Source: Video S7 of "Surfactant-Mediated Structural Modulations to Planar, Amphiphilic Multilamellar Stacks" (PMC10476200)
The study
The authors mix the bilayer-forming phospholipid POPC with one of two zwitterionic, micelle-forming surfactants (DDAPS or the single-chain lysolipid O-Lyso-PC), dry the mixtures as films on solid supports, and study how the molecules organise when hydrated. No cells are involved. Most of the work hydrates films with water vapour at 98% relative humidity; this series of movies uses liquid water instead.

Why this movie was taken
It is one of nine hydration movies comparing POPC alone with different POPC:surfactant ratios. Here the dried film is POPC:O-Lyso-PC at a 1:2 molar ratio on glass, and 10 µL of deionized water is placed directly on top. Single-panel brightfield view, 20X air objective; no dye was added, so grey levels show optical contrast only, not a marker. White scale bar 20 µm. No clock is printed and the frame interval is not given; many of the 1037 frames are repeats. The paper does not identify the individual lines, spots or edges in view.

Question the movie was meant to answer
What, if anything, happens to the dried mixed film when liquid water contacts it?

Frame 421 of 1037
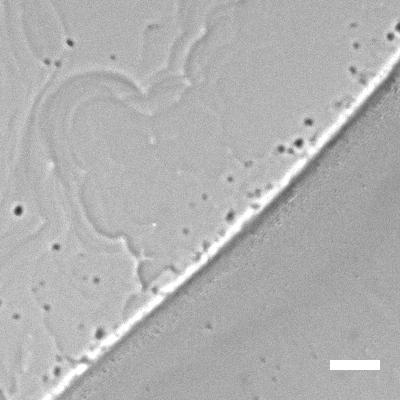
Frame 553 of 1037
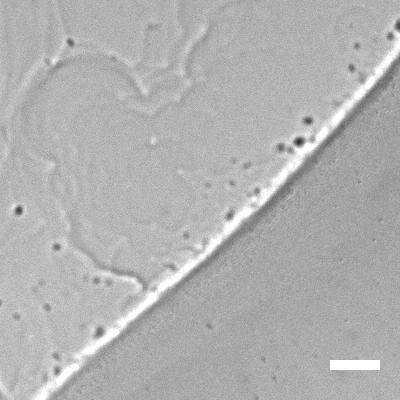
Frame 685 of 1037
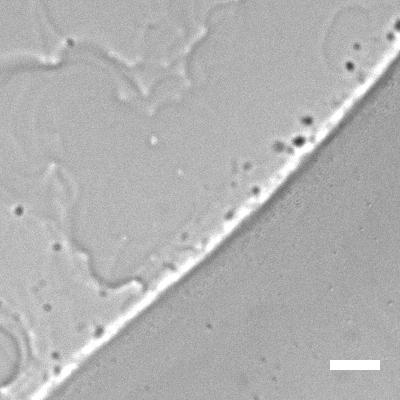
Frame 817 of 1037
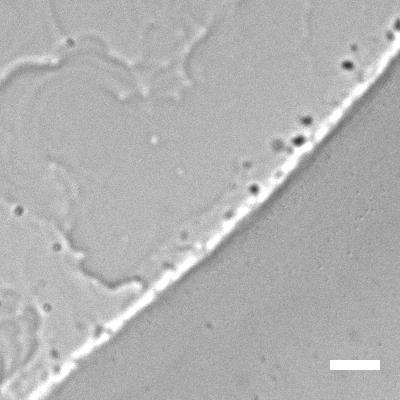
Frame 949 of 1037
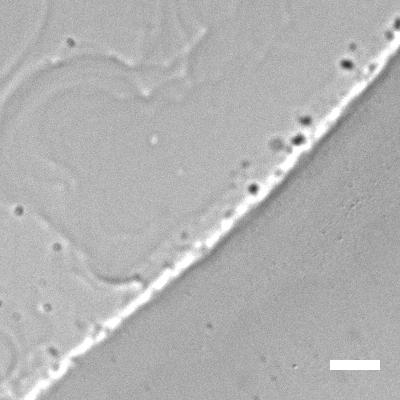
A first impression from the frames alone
Separate lamellar domains advance and retreat in step, and grains across the edge follow the same rhythm. Seen: from about frame 553 the lower step, the upper terrace and the neighbouring domain swell and withdraw together, moving in different directions, while fixed bodies stay put. The notes record grains on the smooth side pausing or backing off as domains swell and running toward the film as they shrink. Motion in different directions excludes stage drift. Established: hydrated phospholipid stacks change water content reversibly with vapour pressure. Inference: film and liquid share a driver such as room humidity, airflow or uneven drop evaporation. An internally generated cycle of water uptake and loss is also possible. The background describes no reversible breathing of a film beside liquid water.

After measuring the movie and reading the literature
Drying lipid film and nearby drop pulse together
In one movie, several patches of a lipid–surfactant film beside a water drop grow and shrink in step, and moving specks in the drop stall or back off when the patches grow and run toward the drop's edge when they shrink; changing air humidity or evaporation is the likeliest cause but was not tested.

The cause of what follows is untested: no humidity, temperature, drop shape or clock was recorded, and the grain link could not be checked in any other movie. What is measured comes from one movie of one film.

From frame 190 the drop's edge crosses the field: smooth liquid with grains to the lower right, terraced film to the upper left. That assignment is inferred from the passage into liquid at 148–190.

The first reader's observation holds. Three separate film regions fluctuate together with |r| 0.87–0.93 at zero lag, null maximum 0.41. The rounded corner domain joins them: its first component correlates weakly, but its pixels predict the upper terraces with cross-validated r of 0.90, against 0.03 for a water patch. A fifth, small domain at upper right does not follow the grains. Fronts move back and forth by several micrometres.

The grain link, known to the reader only from notes, is real here. All 27 testable moving grains have the same sign, 23 above their own null: they slow or reverse when domains expand and run toward the film when domains contract. They share one flow, and some tracks merge, so they are not 27 independent tests. Median velocity correlates 0.77 with the film's upper terraces; 15 stuck grains give 0.02. Against the tracked lower-step position the figure is lower, 0.48. The dry film before water is silent by the same measure, no kept frames repeat, and background brightness is unrelated. Some film-side bodies do correlate with the signal, probably because steps pass over them.

The likeliest cause (65%, inferred) is the air: when evaporation is suppressed the film hydrates and the flow toward the contact line weakens. Irregular timing fits, and domains swell, and small ones fade, before a drop edge is in view. Grain flow seems to lead the film slightly, weakly favouring a common driver. Surfactant released by the film, or motion of the drop edge, remain possible and would explain reversals more simply.

The effect is not general in the series. The 1:3 film shows a few partly synchronous wobbles; the 1:4 and POPC films mostly move one way; the 1:1 lysolipid and 1:2 DDAPS movies show no suitable edge.

The source uses these videos only to say that mixtures dissolve in bulk water. Of related papers I saw abstracts only; none described film and drop moving together. I rate it a new case of known physics, useful mainly as a caution that such films may respond to the room.

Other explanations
1. Film drives the flow (surfactant released as domains expand, Marangoni flow away from the edge), 15%. For: right sign, explains reversals. Against: grains lead rather than follow, and velocity follows film position (0.77) more than its rate of change (0.26). Untested: no surface-tension or surfactant reading.
2. Drop-side driver (contact-line or drop-shape changes, vibration), 13%. For: edge position weakly coupled (0.46, 0.24) and visible in the correlation map. Against: film changes before the edge is in view. Untested: drop shape unseen.
3. Self-generated water uptake and loss in the film, 5%. Against: aperiodic, and it does not by itself move grains.
4. Drift, focus, illumination, repeated frames, 2%. Against: stuck grains 0.02, background 0.05, no repeats, dry interval silent. For: some film-side bodies correlate.

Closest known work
Opened: only the source, PMC10476200 (passages). Same film; dissolution in liquid, lamellar order in vapour. Left as new against it: reversible, synchronous domain fronts beside the drop and their link to grain motion.
Not opened, abstracts in search results only, so leads and not tests: PMC4570451, lipid multilayer gratings respond optically to vapours including water (no drop, fronts or flow). PMC12044696, lipid thin films take up and release water in humidity sweeps (no imaging of a drop edge). PMC13423925, droplet-induced swelling and vapour deswelling of polymer brushes (polymer and alkane, no synchronous fluctuation). PMC11089009, simulated drops move in humidity gradients. PMC5816656, laser-set evaporation reverses coffee-ring flow (no film coupling).

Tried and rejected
All-spot linking (about 300 detections per frame, mostly noise) gave no visible grain rhythm and was dropped. A looser tracker let tracks jump between grains; the stricter one was used. First fixed-body tracking used wrong coordinates, redone in a check. Corner PC1 alone gave weak coupling; replaced by cross-validated regression, both reported. One si_008 edge trace (outer4) jumped between edges and was ignored. No claim is made from edge velocity (inconsistent sign).

